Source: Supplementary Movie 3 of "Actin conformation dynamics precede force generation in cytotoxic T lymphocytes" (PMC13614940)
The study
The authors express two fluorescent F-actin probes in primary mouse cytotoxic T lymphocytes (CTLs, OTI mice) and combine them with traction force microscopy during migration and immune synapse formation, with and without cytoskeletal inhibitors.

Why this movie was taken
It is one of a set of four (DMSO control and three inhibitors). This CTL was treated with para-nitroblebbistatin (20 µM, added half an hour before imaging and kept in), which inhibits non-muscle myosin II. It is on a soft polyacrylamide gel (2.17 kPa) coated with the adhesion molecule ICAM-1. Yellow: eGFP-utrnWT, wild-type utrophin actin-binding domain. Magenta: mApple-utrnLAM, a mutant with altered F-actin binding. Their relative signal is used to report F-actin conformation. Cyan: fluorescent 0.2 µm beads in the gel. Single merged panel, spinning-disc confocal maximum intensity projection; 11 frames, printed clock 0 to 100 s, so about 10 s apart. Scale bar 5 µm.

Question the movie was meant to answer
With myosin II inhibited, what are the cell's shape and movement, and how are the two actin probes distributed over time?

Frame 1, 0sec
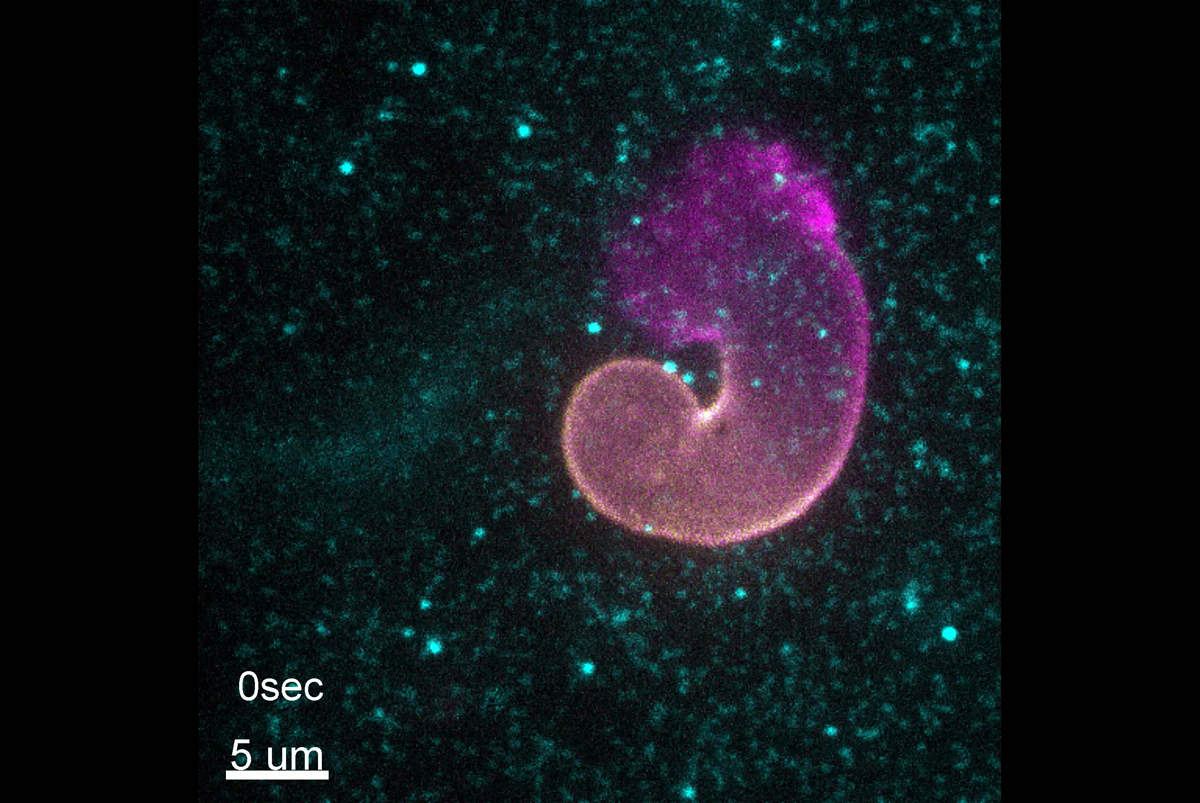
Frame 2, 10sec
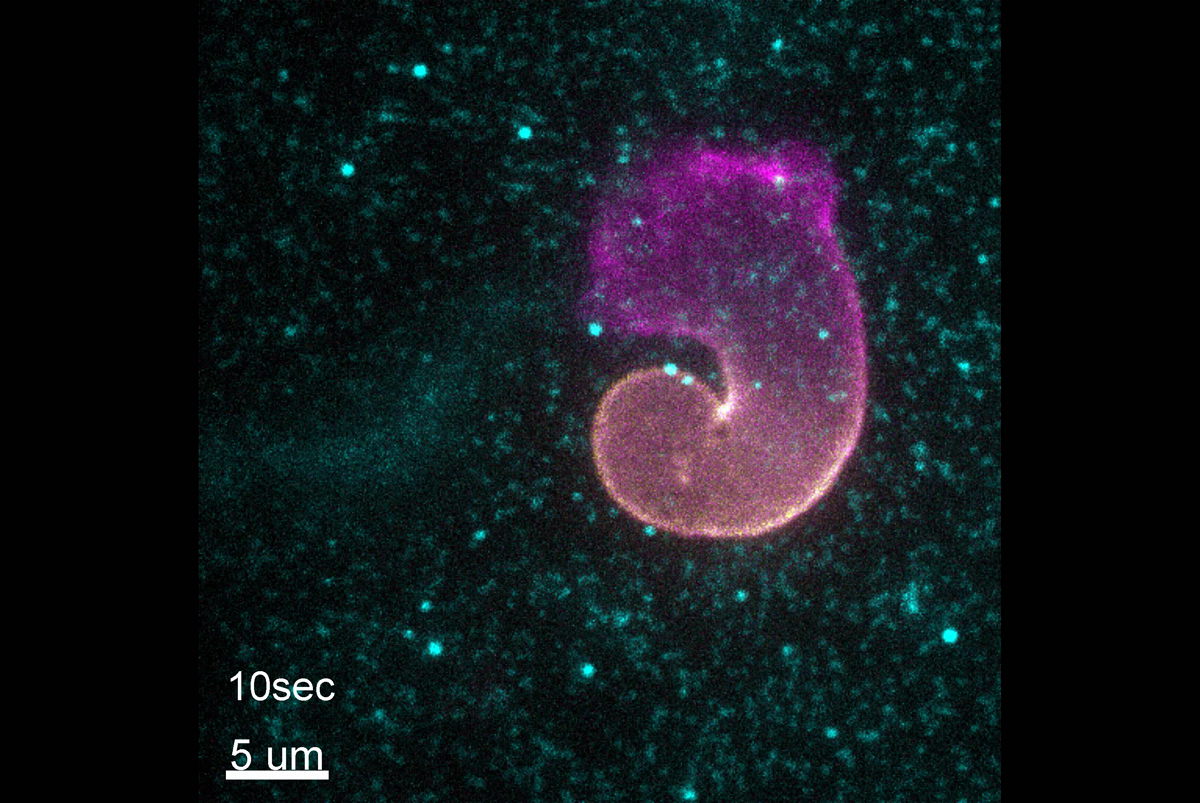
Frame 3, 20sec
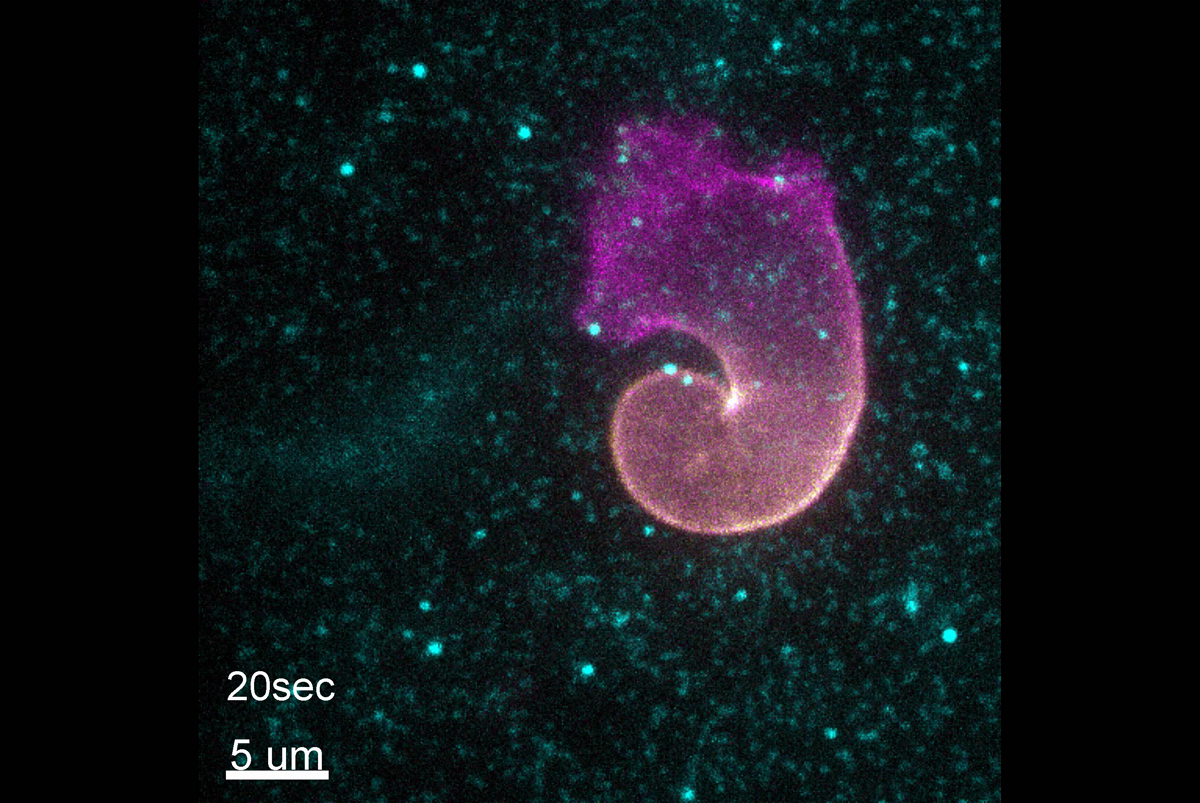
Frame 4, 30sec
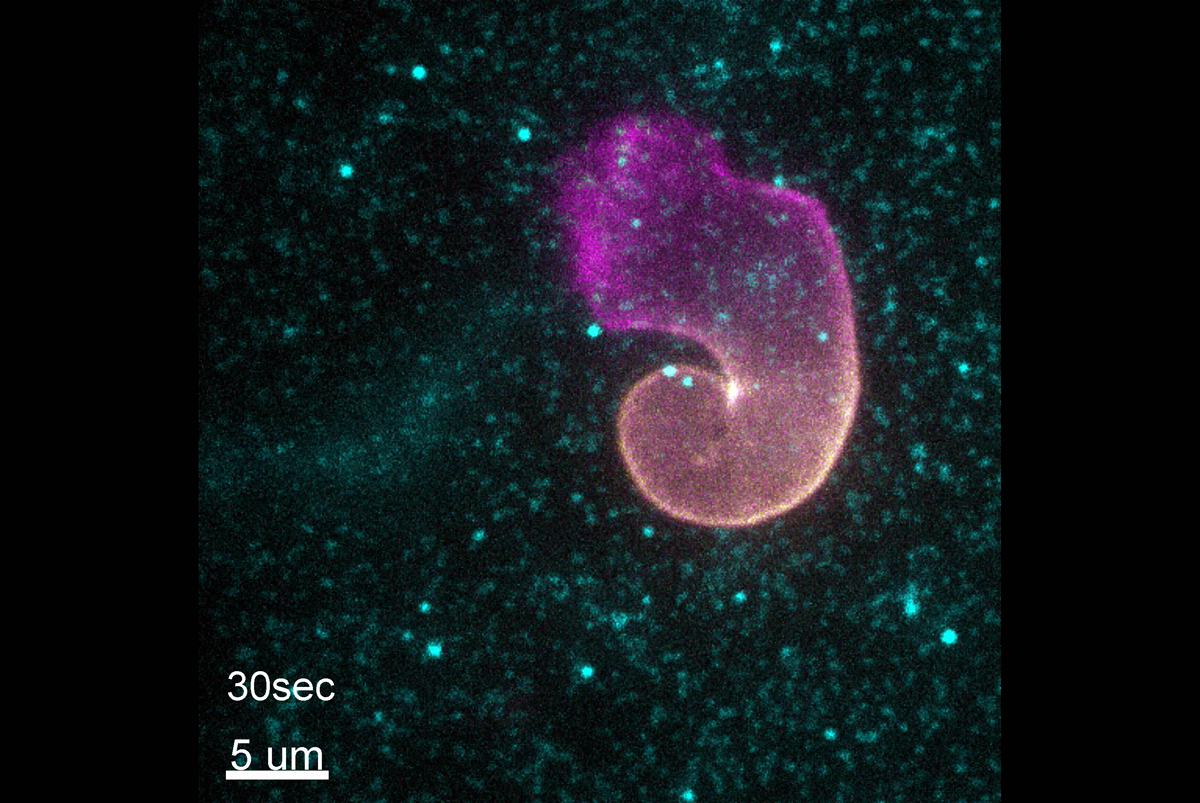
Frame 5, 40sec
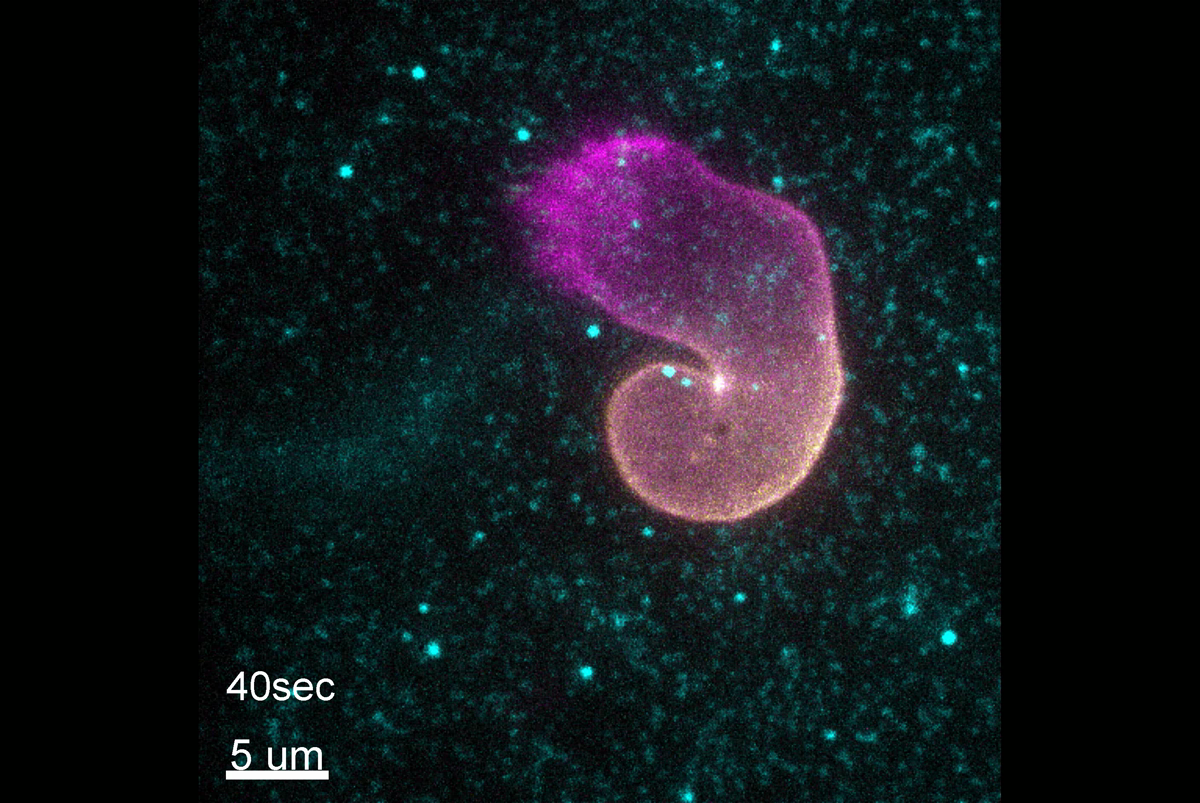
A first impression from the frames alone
The outer flank gains wild-type utrophin before it starts to retract. Seen: in the first 20 s the wild-type probe on the flank rises to more than twice its starting value (level with the crease), while LAM there rises only about 15% and the edge does not move. Inward motion starts at about 30 s and reaches about 0.7 µm per 10 s by 40 s. Established: the two probes prefer different F-actin populations, and exchange within about a second in vitro, so a change over tens of seconds reflects the filaments and not slow probe turnover. Inference: the cortex may be remodelled into a rear-like state first and retract afterwards, without needing full myosin II activity. The new rear is thus specified on the flank and not only at the lobe. The cause could equally be inflow of cytoplasm or cortex, or local thickening.

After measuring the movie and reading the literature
Cell side turns rear-like before it moves
In one crawling killer T cell with myosin II inhibited, the outer side took on the rear-type actin-probe balance before that side moved inward, probably because the cell's front-to-rear pattern slid along its outline as the front turned away.

What could not be tested comes first. There is one myosin-inhibited cell, no marks to follow material, no cytosolic control and no perturbation, so cause is open. One test of my own explanation also failed.

The observation holds. On the outer flank, rim wild-type utrophin more than doubles in 20 s (30 to 70 units, error 2-3) and triples by 30 s, while LAM stays near 100. The lower flank edge stays within 0.2 um for those 20 s, then goes in by 0.6-1.3 um at 40 s. The doubling precedes 0.6 um of inward motion at 9 of 11 neighbouring positions. The upper flank had already moved up to 0.35 um by 20 s. Since the merge resembles a screen blend, I unmixed it both ways: LAM is flat in one and up about 9-31% in the other at rows 375-400, but the ratio rises in both.

The interpretation is weaker. The ratio profile slides along the rim by 3.2, 5.4, 7.7 and 8.9 um in the next four frames almost unchanged in shape, with 3-8 overlapping positions and a poor fit in the fifth. The boundary between LAM-rich and WT-richer actin stays 12-14 um behind the front tip in 11 of 11 frames, or drifts from about 12 to 9 um under a broader front definition. The interior beside the rim changes in parallel. Inward motion starts at 27-40 s everywhere, though the ratio is then 0.33 to 1.08. So I infer that the front-to-rear pattern mostly passes a fixed place and the body then swings after its new front. Against a pure version, a front-distance model overpredicts the early rim (R2 -0.35); conversion in place of former leading edge probably adds.

Other movies disagree. Ratio rises first at 6 of 6 positions in the SMIFH2 cell and 4 of 4 in an untreated cell, both abandoned protrusions, but at only about 3 of 12 in the DMSO cell. The order is neither general nor specific to myosin inhibition.

The source paper says that probe bias survives pNB and lies upstream of force, but times probes only at synapses. Supplementary Fig. 3a shows the pNB distribution as stills; main Fig. 3a could not be opened. The nearest opened paper describes the same bias in neutrophil-like cells; a stretched-actin probe marks retracting cortex in myosin II-null Dictyostelium. What is left as new is a timing on one flank of one cell.

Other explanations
1. Conversion in place of former leading edge as the main cause. For: SMIFH2 lobe 0.1-0.2 -> 0.32-0.42 by 20 s, then about 1-2.6; the front-distance model misses early frames. Against: steady whole-cell boundary. 20%.
2. Local cortical remodelling that specifies and triggers retraction (first reader). For: the WT rise leads at 9 of 11 positions. Against: near-synchronous onset at ratios 0.33-1.08, interior changes too, DMSO mostly edge first. No perturbation available to test it. 8%.
3. Inflow of cytoplasm/cortex or thickening. For: the tail lobe slides about 1 um per 10 s (outline-dominated); inner LAM rises about 20-40% at rows 375-425 (linear). Against: the rim pattern moves about 2 um per 10 s and the ratio changes, which thickening alone need not give. Not excluded. 6%.
4. Display, bleaching or unmixing artefact. Against: both blend models agree on the ratio and totals change little. 1%.

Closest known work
Nearest: PMC7688639 (opened at keywords): the same probes in neutrophil-like cells, utrnLAM front-enriched relative to utrnWT, dwell times about 1.1 and 1.3 s. Same bias; left as new is only the timing against edge motion on a flank, in one pNB-treated T cell.
PMC3192770 (opened at keywords): a myosin motor-domain probe for stretched actin marks sides, rear, and retracting cortex even in myosin II-null Dictyostelium. Same kind of state-on-retracting-cortex result; no lead time in the passages read.
PMC5863766 (opened at keywords): in attractant, delayed rear retraction needs no myosin II motor; in repellent, myosin polarises 2-4 s before rear retraction. Same question of order, no conformation ratio.
PMC13614940 (opened): LAM conformation leads force at the synapse by about 60 s; not the flank.

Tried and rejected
Loose mask edge included halo; replaced by half-maximum edge. First script failed. Front-distance prediction of early rim values failed: evidence against pure passage. Texture tracking inconclusive in the flank, so material flow is unresolved. The tangential shift fits frames 2-5 but not frame 6. CK666 not measured. DMSO, Movie 1 and Movie 5 counts were read from the tables of checks with interpolation, taking retreat from the furthest protrusion where the edge first advanced, and approximate scale; several leads are shorter than one frame.

